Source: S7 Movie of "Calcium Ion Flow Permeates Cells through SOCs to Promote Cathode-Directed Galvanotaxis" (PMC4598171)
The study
The authors culture mouse fibroblasts and human prostate cancer PC3 cells in a narrow PDMS chamber (0.8 mm wide), pass direct current through it via agar bridges, and test which ions, channels and signalling pathways affect how the cells move.

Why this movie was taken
It compares PC3 cells under four conditions. Top left: control, 5 V/cm. Top right: AG1478 (receptor tyrosine kinase inhibitor, 10 µM). Bottom left: SKF96365, labelled "SKY96365" (store-operated calcium channel blocker, 10 µM). Bottom right: siRNA against Orai1, the pore-forming subunit of those channels. The arrow labelled EF points right; which electrode is on which side is not printed. The images are green-tinted time-lapse microscopy; no fluorescent marker is described for them. The methods give one frame per 6 min for 7 h; the printed clock runs from 1 h to 7 h. Each panel has its own scale bar, drawn at different lengths; 100 µm is printed at bottom right.

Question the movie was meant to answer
How do PC3 cells move in an electric field, and does each treatment change their movement or its direction?

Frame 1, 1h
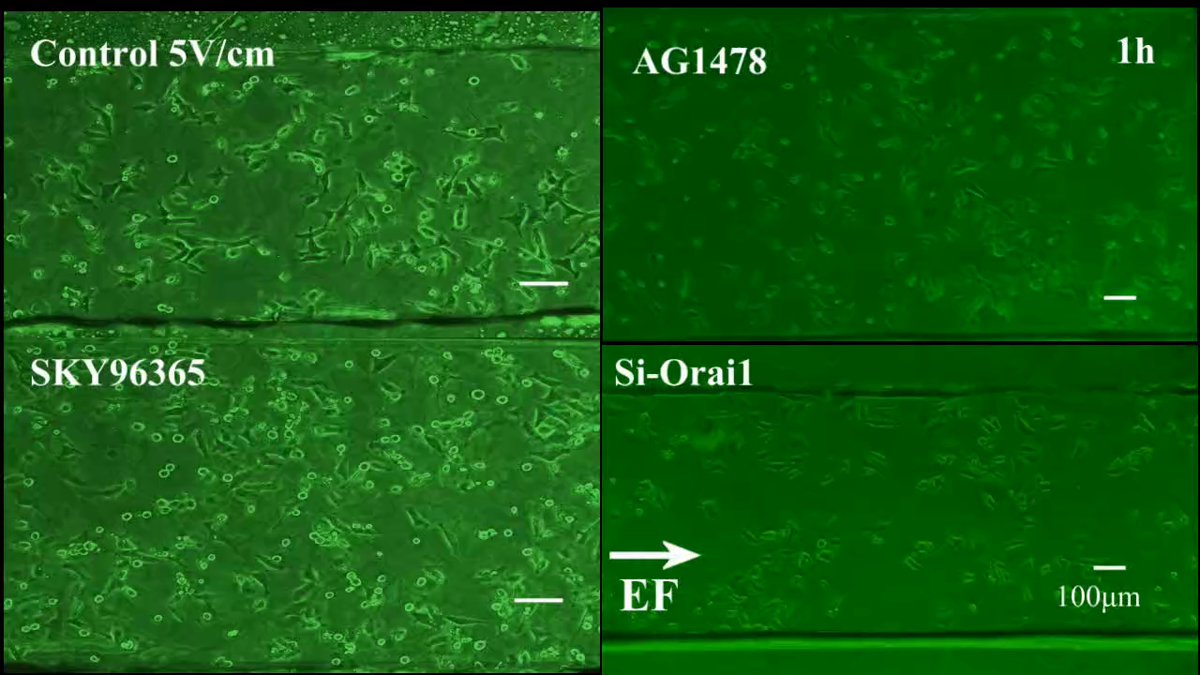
PC3 cells, a line from a prostate cancer metastasis, crawl by pushing out actin-rich protrusions, gripping the substrate and pulling up the rear. A direct-current field can bias where the front forms, a response called electrotaxis. It probably acts by shifting membrane potential or charged surface proteins unevenly across the cell, and signalling turns that difference into polarity. The experiment tests two such routes. AG1478 mainly blocks the EGF receptor, which in 3T3 fibroblasts moves toward the cathode side and contributes to early steering (PMC11980103). SKF96365 and Orai1 knockdown both target store-operated calcium entry, which can regulate adhesion turnover and contraction; SKF96365 also hits other channels, so the siRNA is the more specific test.

At the first frame (clock 1h, which seems to label the first hour of recording), many control cells are attached and spread, with spindle or several-armed shapes pointing in mixed directions and no common axis. Near the lower wall a few are joined in a chain along the field. Many more cells under SKF96365 are round and refractile among spread neighbours, suggesting weak adhesion; drug stress, incomplete spreading after seeding or dead cells could all explain this. Orai1-knockdown cells include many slender ones, mostly lying along the channel, so losing Orai1 has not prevented spreading. AG1478-treated cells are scattered and too blurred to judge their shape reliably. One frame cannot show migration, and the scale bars differ.

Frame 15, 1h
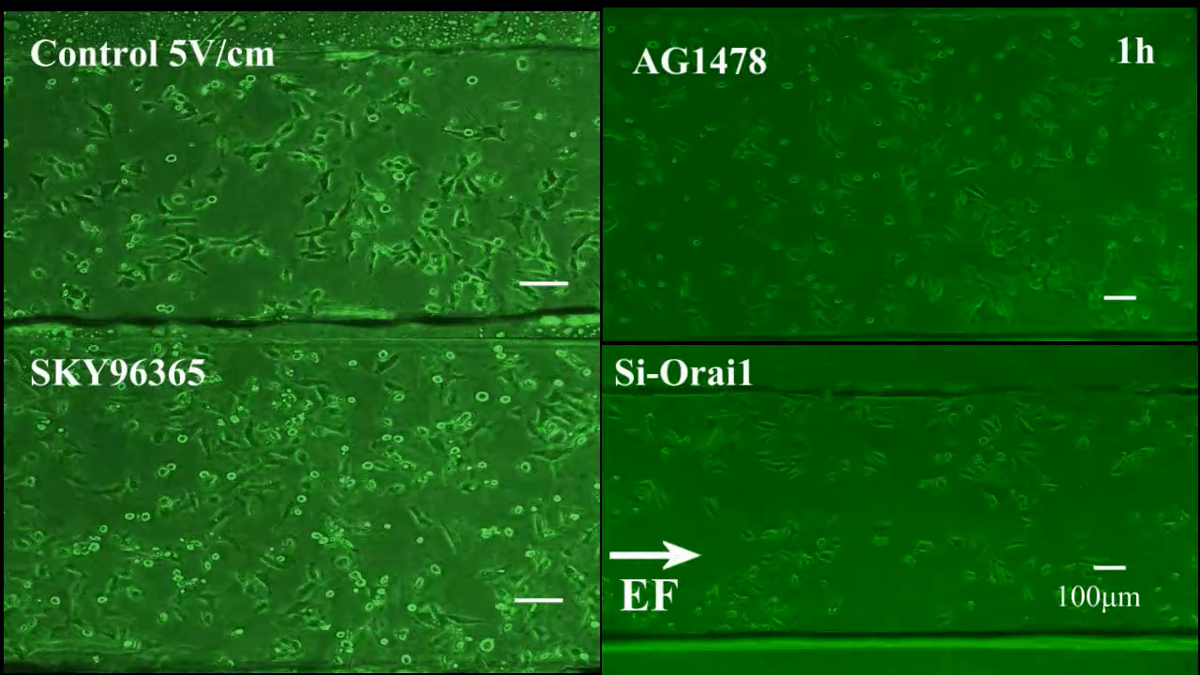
The PC3 cells are still reshaping locally rather than migrating as a population, about half an hour into the recording. Spread control cells change their outlines and their contacts with neighbours while staying close to where they started, with a mean shift along the field of only about 1 µm. AG1478-treated and Orai1-knockdown cells show no common shift either. This fits cells extending and retracting protrusions faster than they move their bodies. Any bias in where fronts form has hardly yet added up to displacement.

Under SKF96365, round and spread cells together step about 5 µm toward the arrowhead in a few sudden jumps, which is the field of view shifting, not crawling. Otherwise many round cells keep their places, so they are probably at least loosely attached. Some round clusters look smaller or less refractile, which could mean cells are flattening, detaching or leaving focus. Orai1-knockdown cells remain elongated. A few spindles can be made out among the AG1478-treated cells as they come into focus, so receptor inhibition has not abolished elongation. The treatments cannot yet be ranked by directionality.

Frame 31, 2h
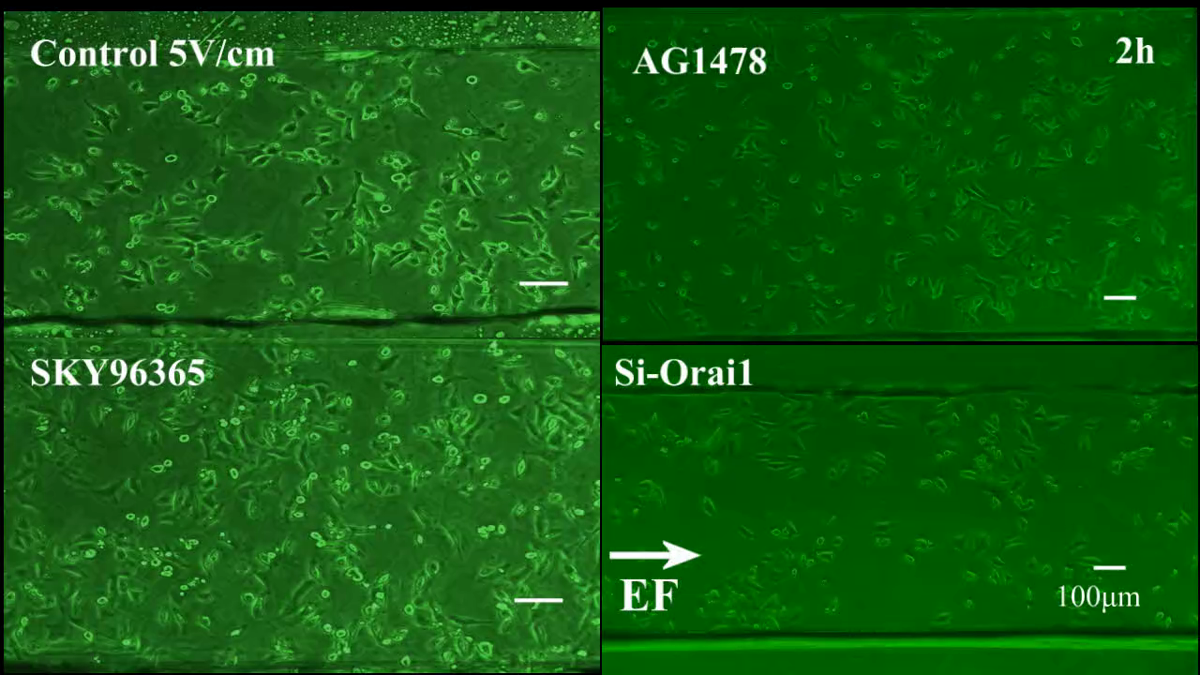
Control PC3 cells begin to drift together toward the arrowhead side while they keep remodelling their arms. Over this half hour the mean shift is only about 3 µm, but among points followed on cells those moving more than 7 µm toward the arrowhead outnumber those moving the other way by 24 to 4. The chamber walls and several round cells stay put, so the spread cells are crawling rather than being carried. Their long axes still point in all directions. The chain near the lower wall lies along the field as it did at the start, so it is not evidence of alignment by the field. Fronts are probably forming a little more often, or lasting a little longer, on the arrowhead side.

Under SKF96365, spread cells are already turning. The share of cell edges lying within 30° of straight across the field rises from about 37% to 53%, with no shift toward the arrowhead. The drug has therefore blocked neither adhesion nor reorientation, and round cells remain among the flat ones. AG1478-treated and Orai1-knockdown cells also change outline, without a shared shift toward the arrowhead.

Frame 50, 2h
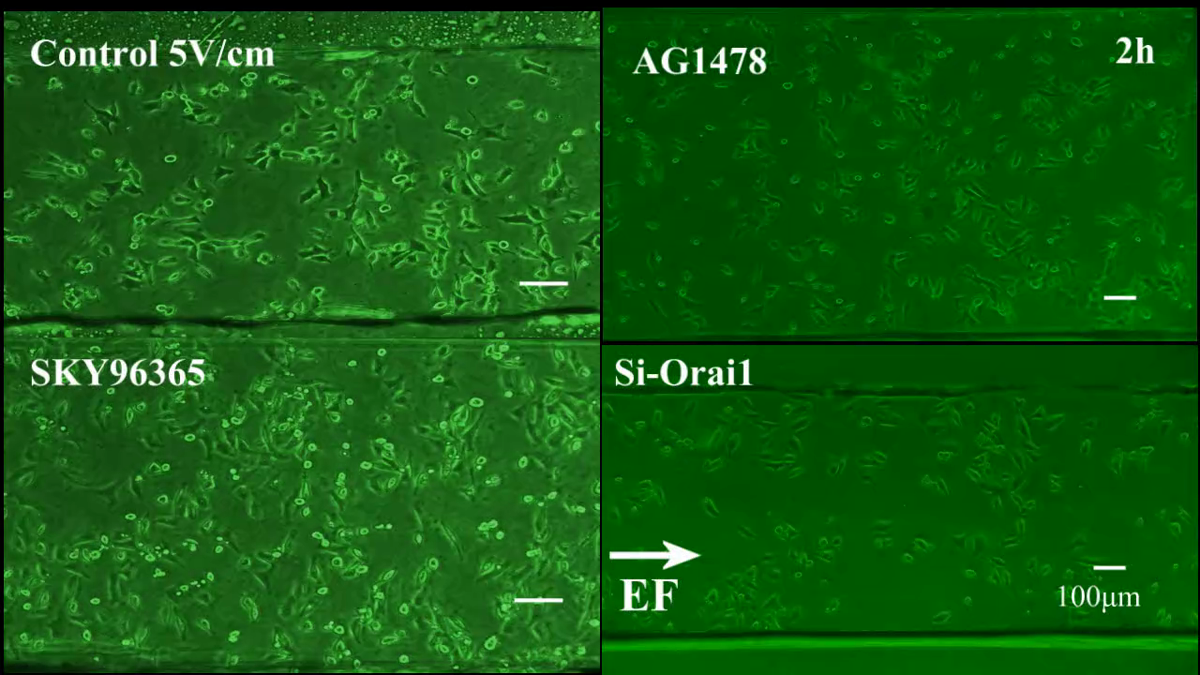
Control PC3 cells keep creeping toward the arrowhead side, at about 3 µm per hour averaged over moving and fixed cells, within continuing cycles of extension and retraction. The bias is small beside each cell's own wandering, so it shows in the balance of many cells rather than in any one. The chain near the lower wall still lies along the field but is looser, while cells farther along the channel stack across it. Control cells as a whole are only beginning to favour the cross-field axis.

Under SKF96365, more than half of the cell edges now lie close to straight across the field, and as many tracked points move one way along it as the other. These cells are turning relative to the field without being steered along it. Round, refractile cells persist and some appear newly bright among spread neighbours, so some cells probably switch between flat and rounded states through weak adhesion, contraction or division.

Orai1-knockdown cells also start to turn from lying along the channel, and AG1478-treated cells adjust their outlines in place. Neither group shows a clear shared displacement.

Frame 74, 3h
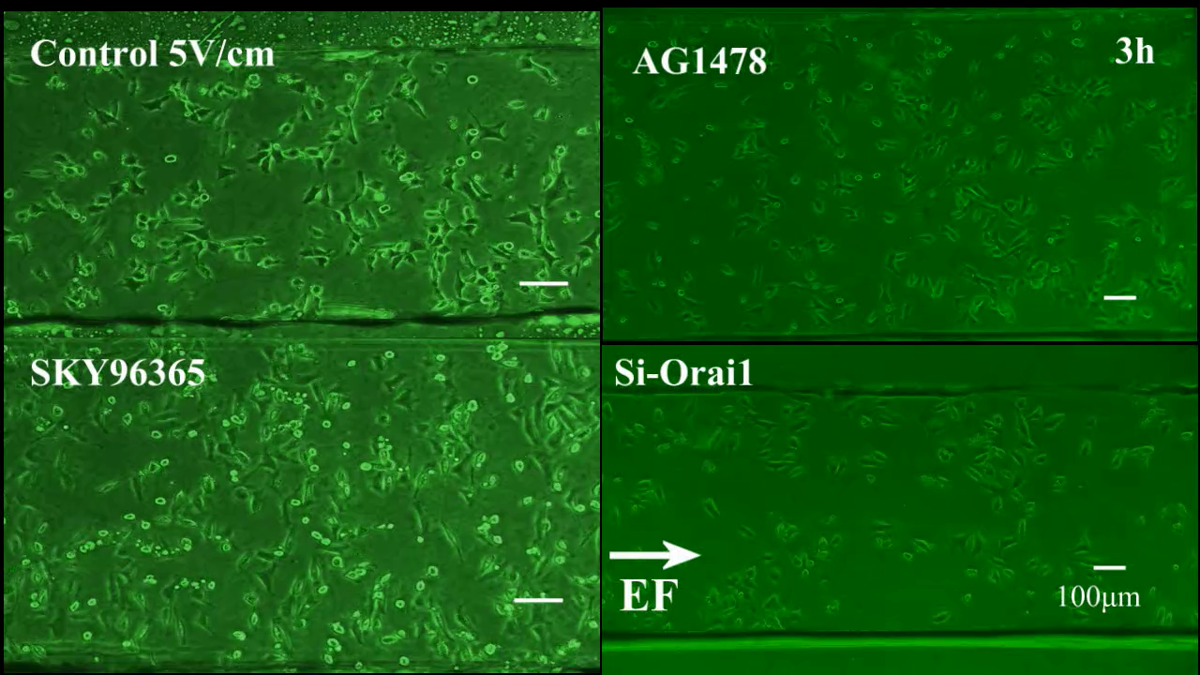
Control PC3 cells are now plainly migrating as a population toward the arrowhead side, at about 4 µm per hour on average, while swinging their long axes across the field. Of the points followed on these cells, 27 moved more than 7 µm toward the arrowhead and only 2 away. Just over half of the cell edges now lie within 30° of the cross-field axis. The chain near the lower wall has loosened further as its cells leave the along-field axis. Many cell types turn perpendicular to a field while migrating in it (PMC12193095), so turning and drifting may be two parts of one response.

Under SKF96365, a star-like group of spread cells in the upper part of the channel has become more rounded and refractile, while nearby cells stay flat and continue to turn across the field. This fits local loss of spreading, through increased contraction or weakened adhesion; drug toxicity or division cannot be excluded. The treated cells still move about but show no common direction.

AG1478-treated and Orai1-knockdown cells change shape locally with almost no net shift, so both lack the drift the control shows.

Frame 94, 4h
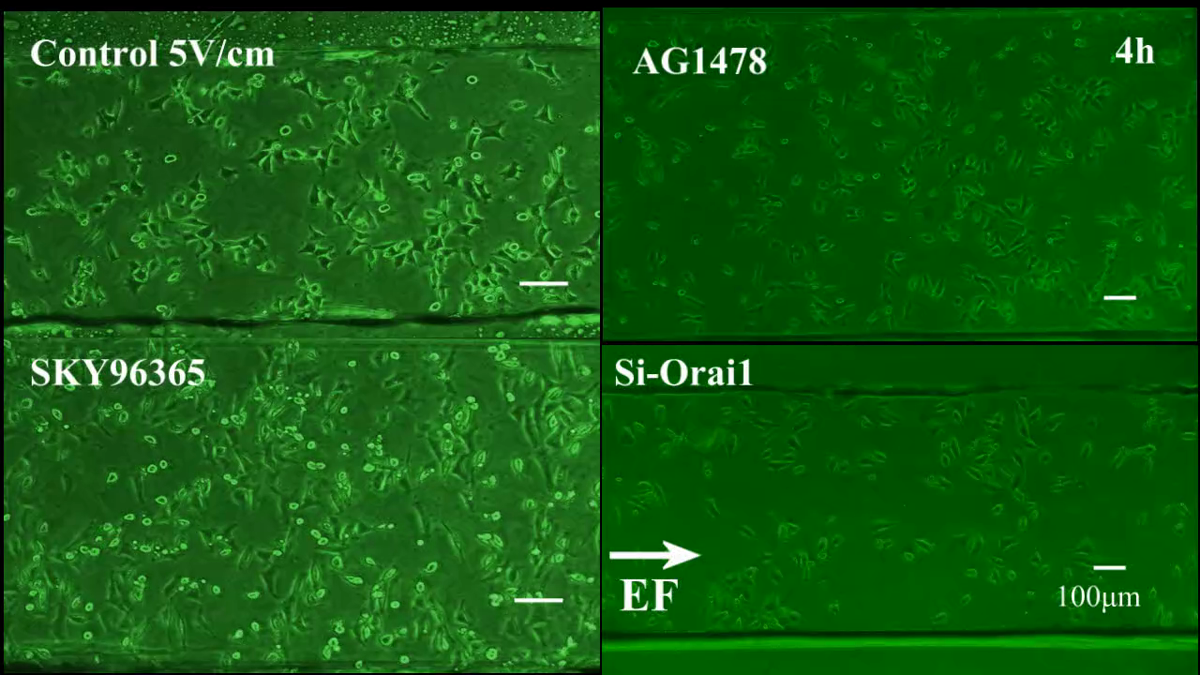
Control PC3 cells keep drifting toward the arrowhead side at about 4 µm per hour as more of them turn across the field; roughly 60% of cell edges now lie within 30° of that axis. The chain near the lower wall has broken into short, star-shaped or angular cells, some already pointing across the channel, so cells that began along the field are joining the turn. Several round control cells remain nearly fixed. The directed motion therefore belongs to spread cells that can grip and pull.

Under SKF96365, about 70% of cell edges already lie across the field, yet the cells show no net displacement along it. The star-like group retains bright rounded bodies with flat cells visible among them, so adhesion and contraction probably differ from cell to cell, rather than the drug collapsing them all.

Orai1-knockdown and AG1478-treated cells shift by only about 1 µm on average and change axis slowly. In these groups the bias that moves control cells is weak or absent.

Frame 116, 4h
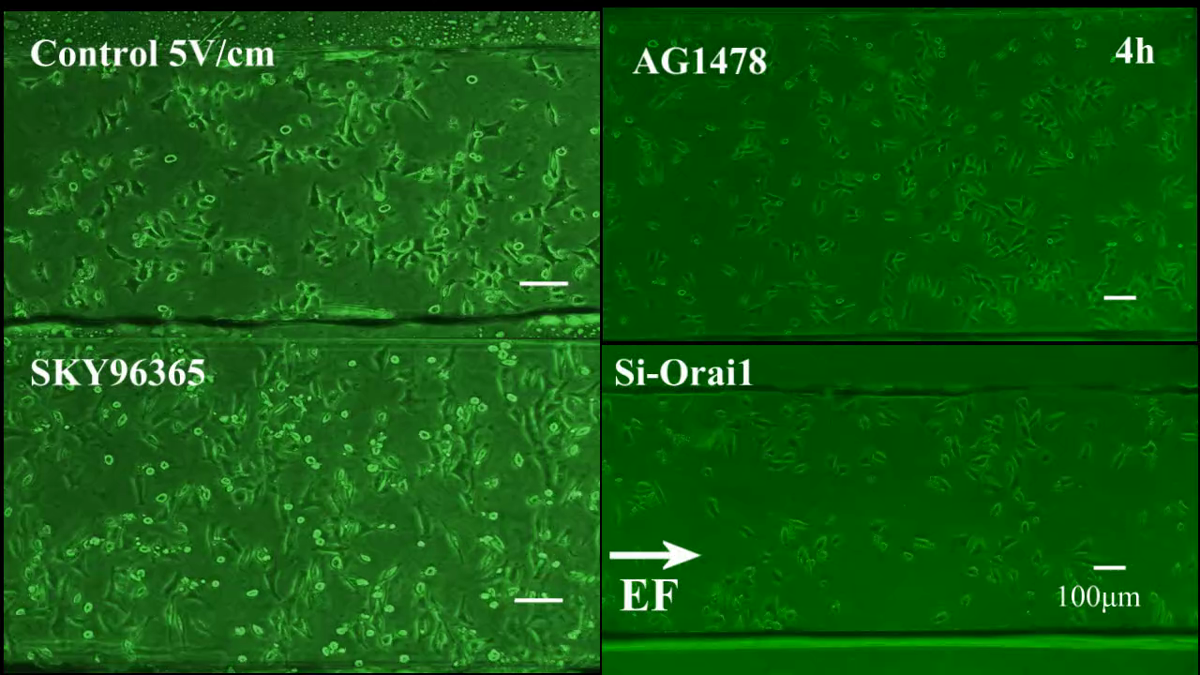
Control PC3 cells continue toward the arrowhead side, at about 4–5 µm per hour, with most now elongated across the field. Of the points followed, 24 moved more than 7 µm that way and 2 the other way. A compact cluster near the lower wall, toward the tail of the field arrow, has loosened, while a small group farther along that wall has held its place. Isolated round control cells and the walls are also fixed, so no bulk drift mimics the response. A cell lying across the field while moving along it must advance broadside, with protrusion probably biased along one long flank.

Under SKF96365, spread cells stay strongly cross-field but move without a common direction. The rounded cells and pairs among flat neighbours mostly stay round and in place. Stable rounding fits lasting weak adhesion or drug injury better than rapid switching between states. Mitotic rounding usually lasts about an hour, so division remains possible for some unless they stay round longer.

AG1478-treated and Orai1-knockdown cells alter their outlines with almost no net shift. By comparison with the control, all three treated groups lack clear directed movement.

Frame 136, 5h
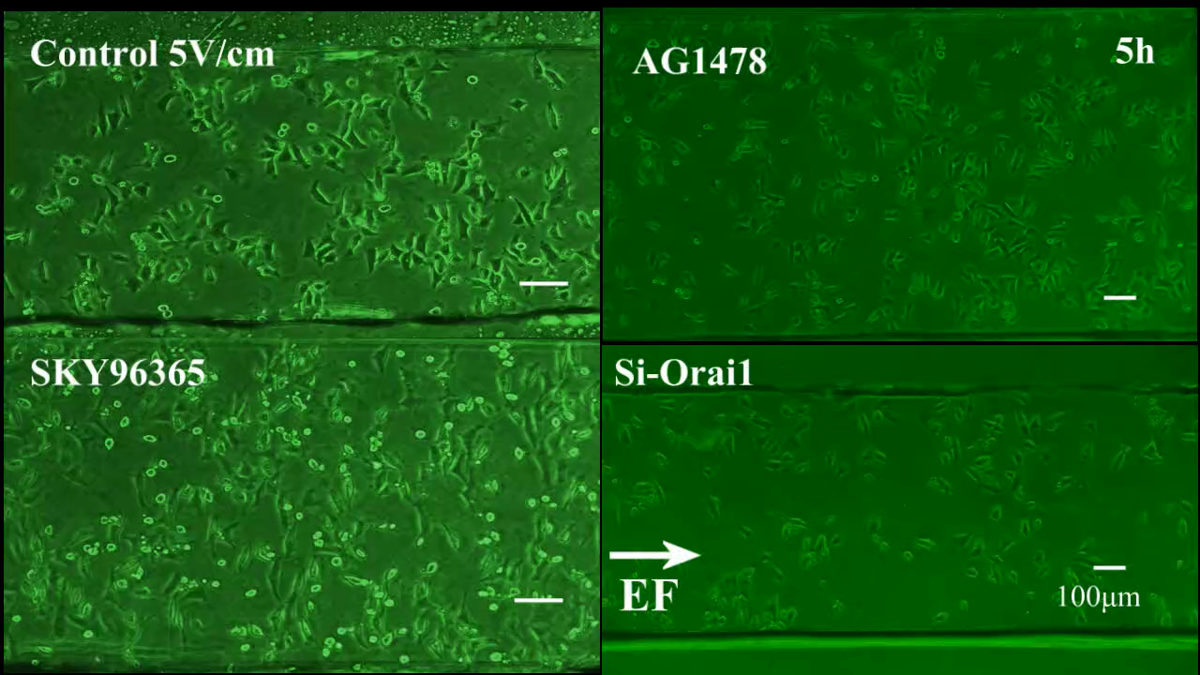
Control PC3 cells make their fastest shared advance so far, about 8 µm per hour toward the arrowhead side, and about 70% of their edges lie across the field. Only one of 114 followed points moved more than 7 µm the other way, against 32 toward the arrowhead. The small group against the lower wall, which had held its place, changes from compact, rounded cells to longer ones lying mostly across the field. Because cells throughout the channel have turned the same way, crowding in that group is an unlikely sole cause. Several isolated round cells stay fixed. The speed and the cross-field alignment rise together here, which suggests, but does not prove, that they are linked.

Under SKF96365, spread cells are just as strongly aligned but do not advance with them. Several round cells, including a cluster by the upper wall, have stayed round and nearly in place, which makes mitosis a weaker explanation and favours lasting loss of spreading, probably from weak adhesion or injury.

AG1478-treated and Orai1-knockdown cells turn slowly toward the cross-field axis while staying near their places.

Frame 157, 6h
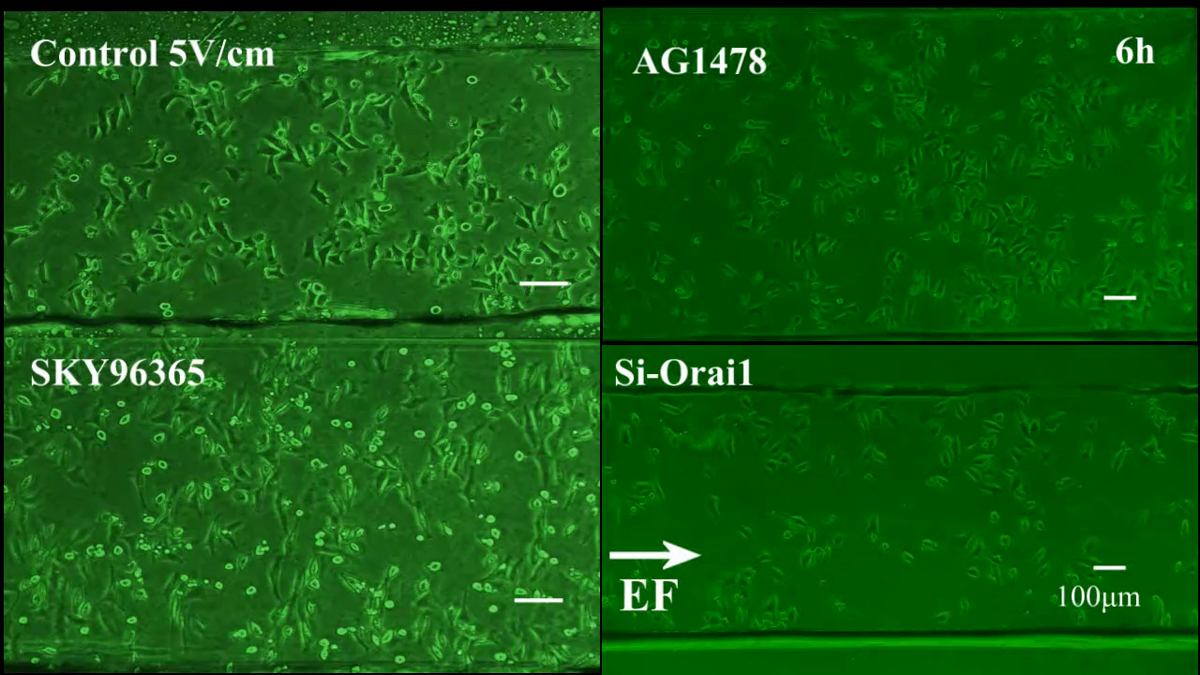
Control PC3 cells keep moving toward the arrowhead side at about 6 µm per hour, still mostly elongated across the field. Alignment has stopped increasing, so it has probably reached a balance between turning and the cells' own reshaping. The small group against the lower wall becomes more compact and rounded again, showing that individual cells can shorten while the population stays aligned.

In the crowded region nearer the arrowhead, one control cell that had been round breaks out into many small lobes and stays lobed and grainy to the end of the interval. Persistent blebbing like this is probably apoptosis, though no death marker is present. Other cells nearby become smoothly round and refractile, one keeping a short tether to the substrate. Mitotic rounding or loss of adhesion could explain these, and only respreading or paired daughters would tell them apart.

Under SKF96365, the rounded cluster by the upper wall and many other round cells persist, which further favours lasting weak adhesion or injury, while aligned spread neighbours show little net travel. AG1478-treated cells are now turning across the field more noticeably, and Orai1-knockdown cells stay partly turned; neither group advances measurably.

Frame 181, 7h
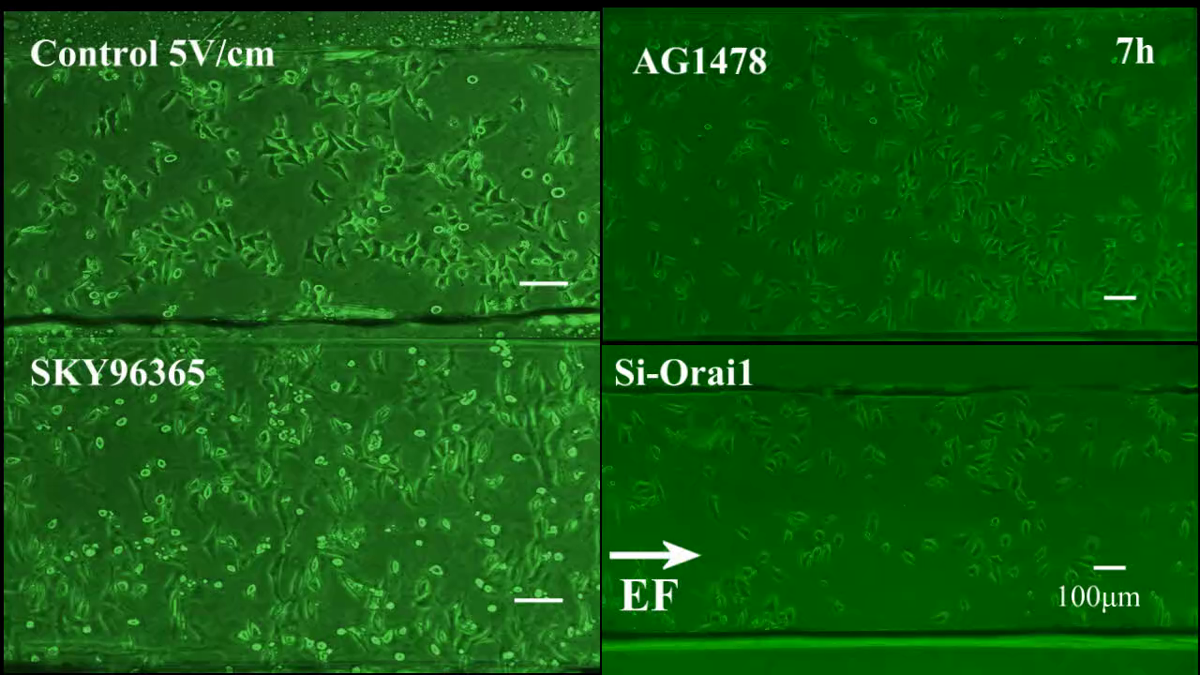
A control PC3 cell divides while the rest of the population keeps creeping toward the arrowhead side. In the crowded lower region toward the arrowhead, a refractile cell that had been round for the better part of an hour is replaced, from one exposure to the next, by two adjoining round cells of similar size in the same place. That is the expected result of mitotic rounding followed by cytokinesis. The lobed neighbour does not do this: it stays grainy and unsplit, consistent with death. Other control cells stay round near the lower wall for hours, too long for ordinary mitosis.

Spread control cells average about 3 µm per hour toward the arrowhead, slower than an hour earlier, and cross-field alignment eases slightly. Growing crowding may be interrupting their fronts.

Under SKF96365, the rounded cells by the upper wall persist beside flat cells elongated across the field, with only about 1 µm of net shift. AG1478-treated cells turn markedly in this interval, to nearly half of their edges across the field, yet stay in place. They can therefore change axis without being steered or carried forward.

